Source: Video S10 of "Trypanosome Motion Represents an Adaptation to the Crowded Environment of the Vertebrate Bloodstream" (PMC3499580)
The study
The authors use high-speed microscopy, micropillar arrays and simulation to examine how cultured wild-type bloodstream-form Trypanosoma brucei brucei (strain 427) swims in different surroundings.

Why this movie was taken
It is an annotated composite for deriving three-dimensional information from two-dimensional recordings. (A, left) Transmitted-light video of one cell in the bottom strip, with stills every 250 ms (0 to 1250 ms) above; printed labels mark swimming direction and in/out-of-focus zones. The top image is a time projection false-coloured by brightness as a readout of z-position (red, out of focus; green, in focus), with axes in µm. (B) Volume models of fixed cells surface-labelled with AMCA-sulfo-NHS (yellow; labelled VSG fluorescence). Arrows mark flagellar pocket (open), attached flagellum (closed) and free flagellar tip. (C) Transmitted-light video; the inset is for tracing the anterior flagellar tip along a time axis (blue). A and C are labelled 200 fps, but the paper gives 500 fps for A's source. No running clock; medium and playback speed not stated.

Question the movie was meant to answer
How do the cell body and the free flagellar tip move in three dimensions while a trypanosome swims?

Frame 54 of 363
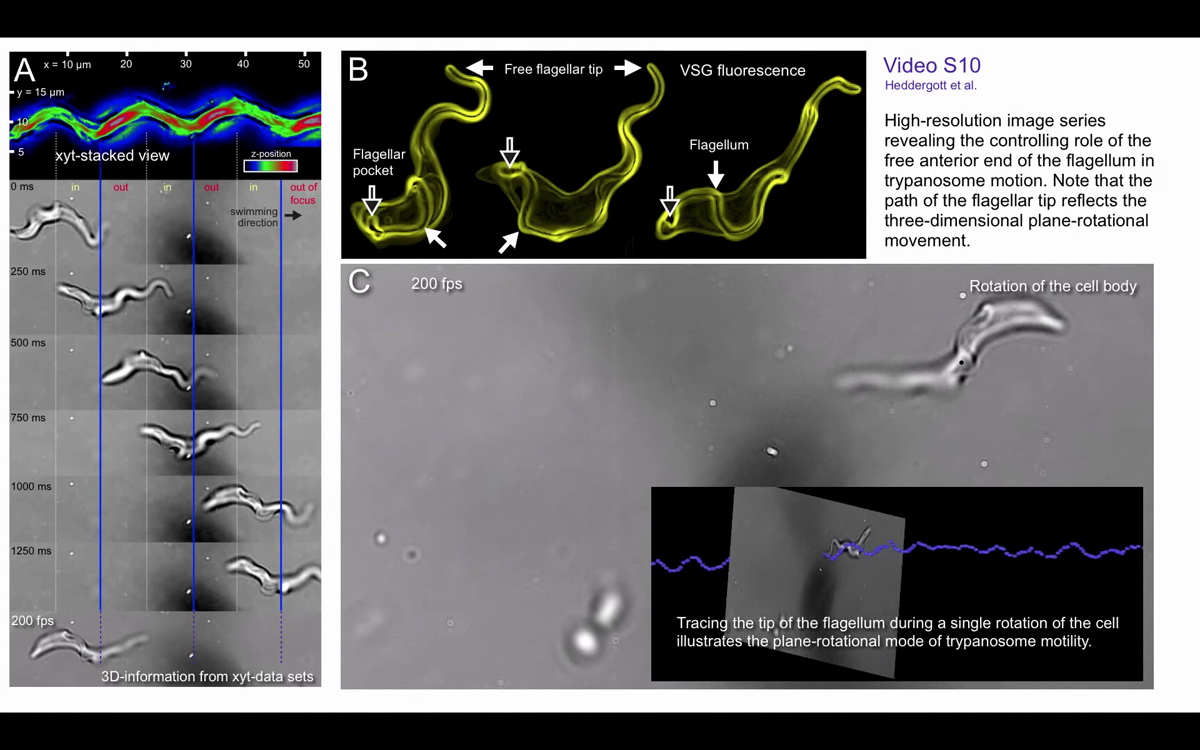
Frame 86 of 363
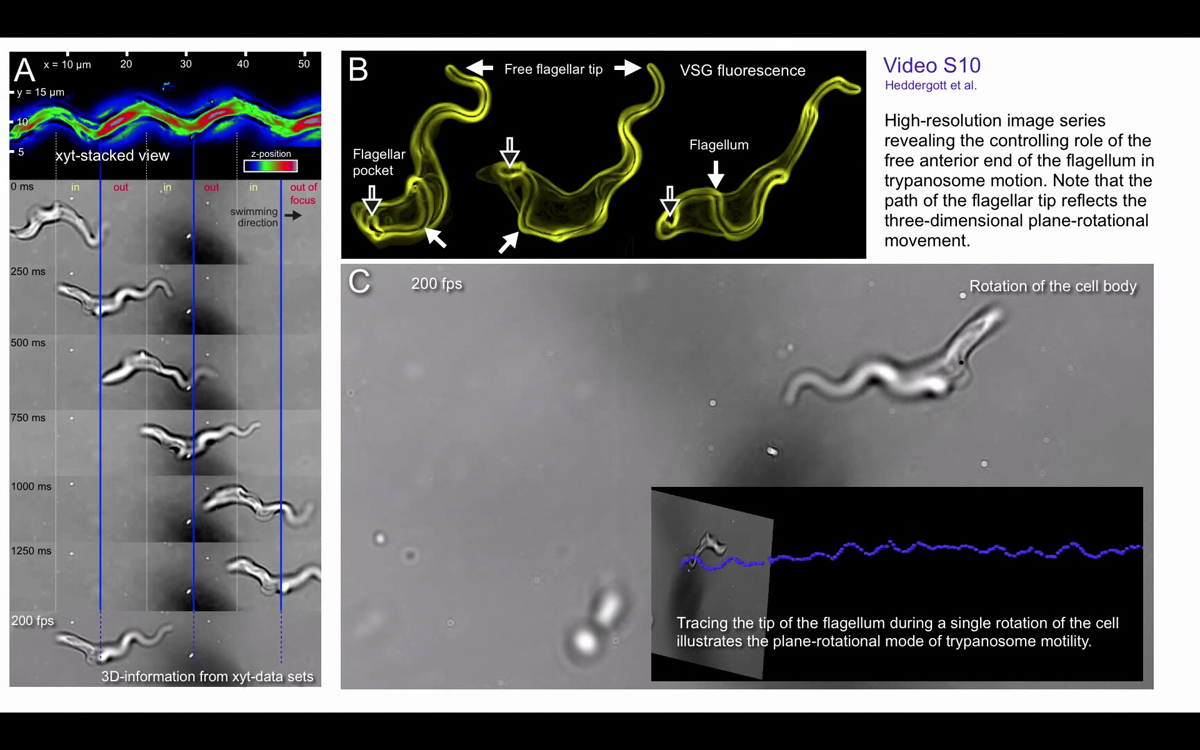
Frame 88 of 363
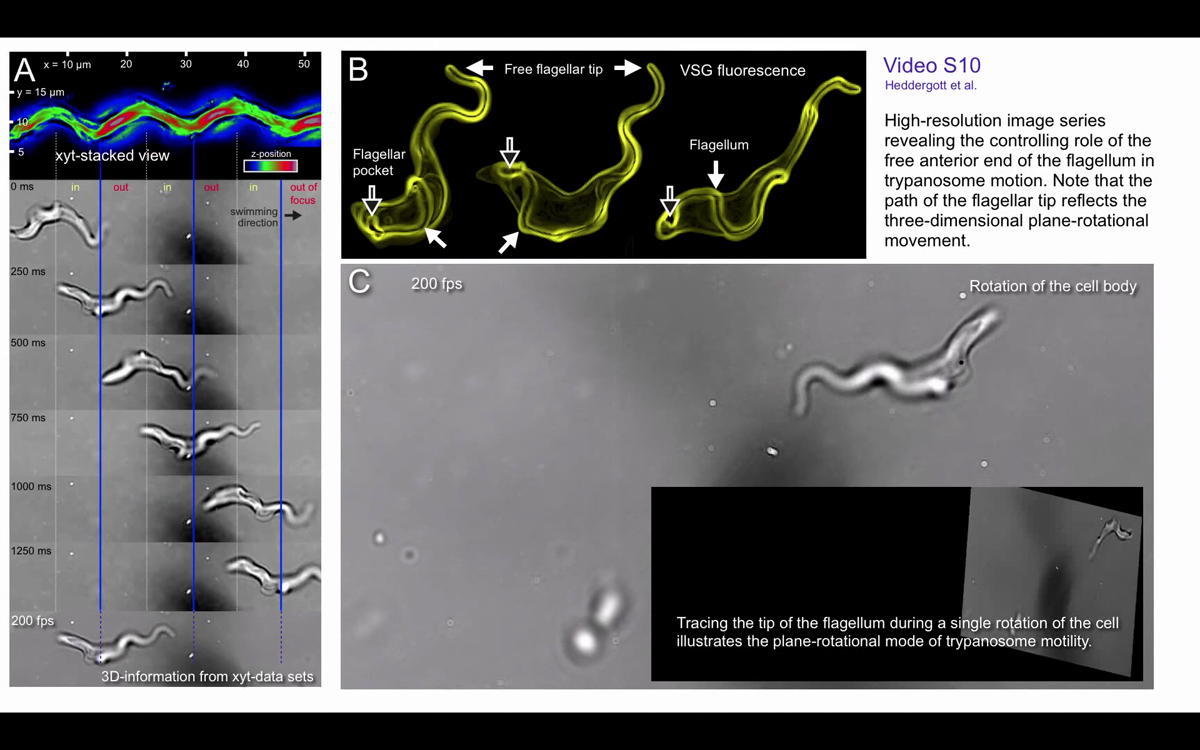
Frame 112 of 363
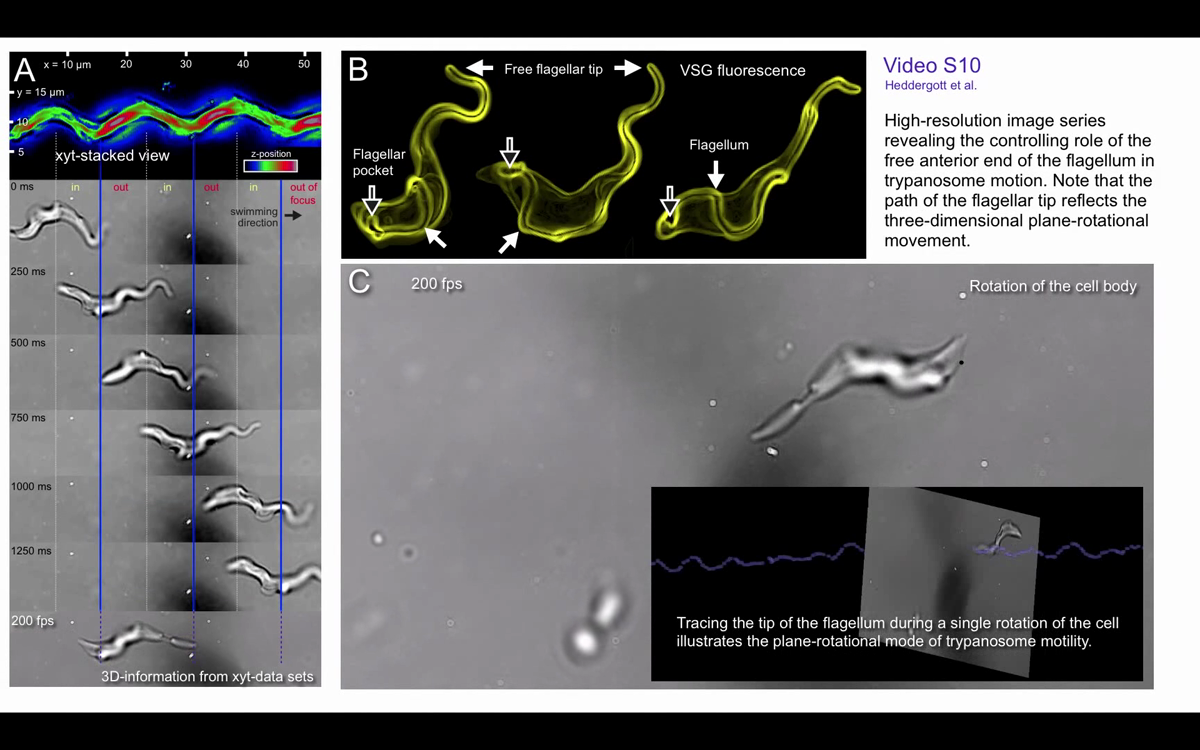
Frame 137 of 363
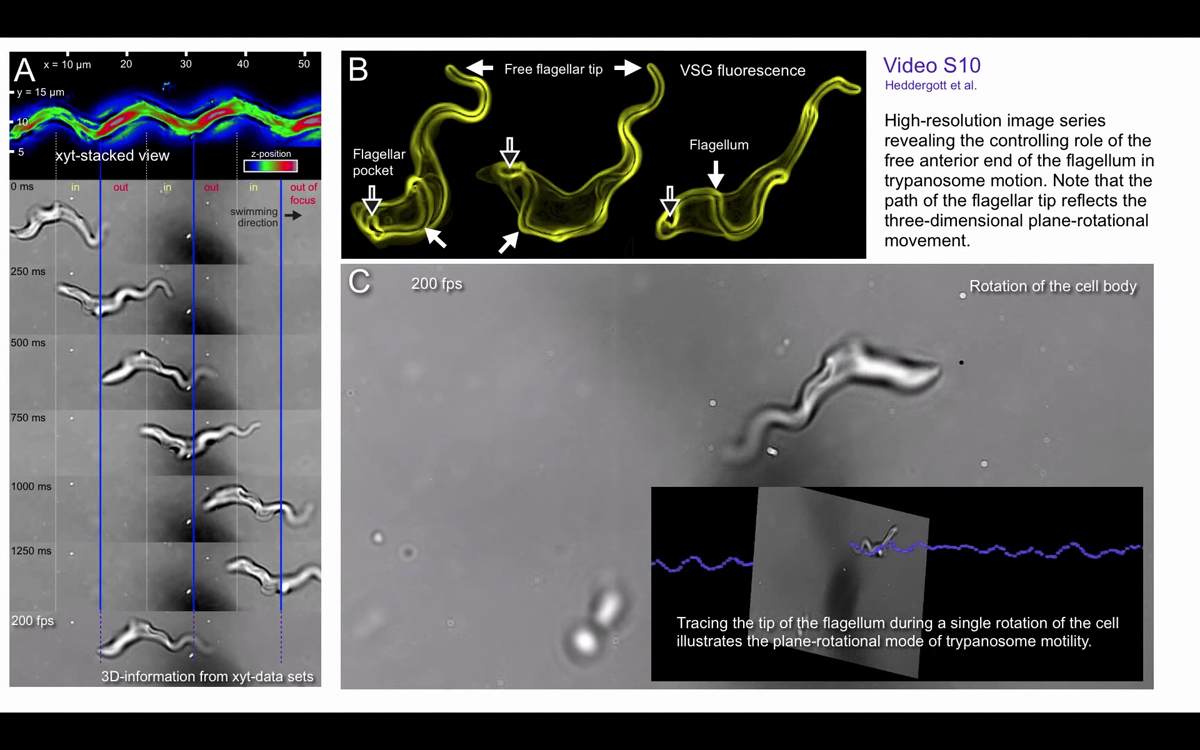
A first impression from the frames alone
Body bends stand almost still in the medium while the cell threads through them, about one bend pitch per roll, with little apparent slip. Seen: the first trough stays at nearly one place from about frame 42 to 103, the next arch from about 112 to 164, the next trough from about 175 to 217, and the next arch from about 237 to 278. The posterior end meanwhile moves up to and past each bend, and flagellar crests sweep rearward. Same-sense bends lie about 15 µm apart, and body views return about every 110 frames, which is also about 15 µm of travel. Known: in a simple viscous fluid, a rotating helix or a wave-driven body normally slips and advances clearly less than one pitch per turn. Inference: near-zero slip suggests one of three things. The medium may resist sideways motion, as a polymer solution can. The flexible body may follow a track laid down by its leading end. Or beat-driven thrust and roll may happen to match the body pitch. The notes reported the standing bends but not why a 1:1 ratio would be surprising.

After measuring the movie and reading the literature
Trypanosome body threads through nearly stationary bends
In 2 of 5 filmed trypanosomes measured, the body slid through bends that stayed almost still in the medium, along a wavy track that the source paper already pictures as a helical path; why this happens is untested.

What is untested comes first. Nothing here tests why the bends stand still: no matched change of medium, no 3D body shape and no measured simulation, and the medium of this recording is unstated.

What is seen is firm for the cell in panel C. I segmented it in every frame and plotted lateral displacement in laboratory coordinates. Body bends are near-vertical stripes while free-flagellum waves run rearward. All six bends tracked moved at 0-0.20 of swimming speed, forward, while the cell passed. Lag correlation gives 0.10-0.15 forward and windowed wave fits give 0-0.15 rearward, so the drift is small but its sign is unsettled. Centreline scatter at a fixed place is 0.09 of the variance, against 0.22 with scrambled roll phase. Debris is fixed and every frame was used, excluding stage drift and strobing.

The ratio of one pitch per roll is less secure. Windowed fits give 0.87-1.00, but a freer, ill-conditioned fit preferred 0.62 for this cell and 0.77 for the cell of Video S4.

Clear threading was found in 2 of 5 measured cells. Video S4's fluorescent cell has drift within 0.05 and scatter 0.06 against 0.17. Video S8's cell is weak: scatter 0.54 against 0.57-0.63, a feathered fan in projection, though its lag correlation also prefers nearly fixed bends, so I do not claim that it slips. Blood-viscosity S6B (0.45; null 0.48-0.73) and low-viscosity S6A (0.96; null 0.85-0.98) do not clearly show it. One cell per set-up cannot test viscosity.

The inferred description is that a bent, rolling body led by its flagellum retraces a helical track. A resisting polymer, a compliant body and a matching rigid pitch all remain open. That 1:1 would be surprising is an inference from simple-helix theory; this cell is, by the paper's account, pulled by its anterior flagellum.

The source paper, the nearest known work, already shows the phenomenon. Figure 3B and 3C plot the narrow trail, with bends sitting on fixed guide lines, Video S4 overlays the cell on its trail, and the text calls it a helical path. Figures 4 and 5 were also viewed. In what I read, no slip, bend drift or advance-to-pitch ratio is given. Later papers opened in passages treat helical paths and shape-dependent pitch. What remains new is a bend-drift measurement in two cells and its spread over five, so I score it as essentially in the source paper.

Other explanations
1. Medium resists sideways motion (polymer network). For: the paper invokes networks in methylcellulose; its maximum speed there, 32 um/s, is near the roughly 30 um/s read from Fig. 3C. Against: the labelled blood-viscosity cell S6B is within null (0.45; null 0.48-0.73, lower edge) with best drift 0.05-0.45 forward at low correlation. Medium of S10C, S4C and S8A unstated. Untested.
2. Compliant body passively follows the leading end. For: bends form at the front and persist. No separating test run.
3. A rigid chiral body whose advance per roll happens to match its pitch. For: the paper's cells travel different distances per roll (9.2 um in Fig. 5, about 15 um in Fig. 3C). But body pitch in the S8 cell was not reliably measured, so 9.2 um alone does not show slip. Not separable from 2.
I cannot rank 1-3; about one third each.
4. Sampling, drift or projection artefact: under 5% for the fixed bends; a 2D projection still limits the 3D reading.

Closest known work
Nearest: PMC3499580 (source, opened): same trail plotted and called helical. Left as new: only the bend-drift numbers for 2 cells and the spread over 5 cells.
PMC4288712 (passages opened): simulated trypanosome swims on a helical trajectory in a simple viscous fluid; shifting the flagellar turn gives a much smaller path pitch. No body-on-path comparison in the passages read.
PMC5308837 (passages opened): helical path from chiral shape, insect-stage cells; path curvature, torsion and pitch, not body-on-path slip.
PMC4752354 (passages opened): helical path and rotation across species; no slip in passages read.
PMC5570225 (passages opened): corkscrew movement; no slip in passages read.
Berg and Turner 1979, cited by the source for polymer networks, not opened.

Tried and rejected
Strobe sampling (all frames used); duplicate frames (time scale only); stage drift or flow (debris fixed). Free-wavelength wave fit: ill-conditioned, reported because its best values oppose 1:1. Low- versus blood-viscosity comparison in S6: not a test, one cell each with different depth, scale and steering. Claim that the S8 cell slips: dropped, because its lag correlation also prefers nearly fixed bends (best drift -0.20, -0.20, +0.05; cc 0.53, 0.38, 0.22; carried-with-cell cc 0.03 to -0.28) and its same-place variance, 0.54, is just below null 0.57-0.63; large flagellar beating blurs it. Simulation S14 viewed, not measured. First segmentation of S6B was cropped and was redone.

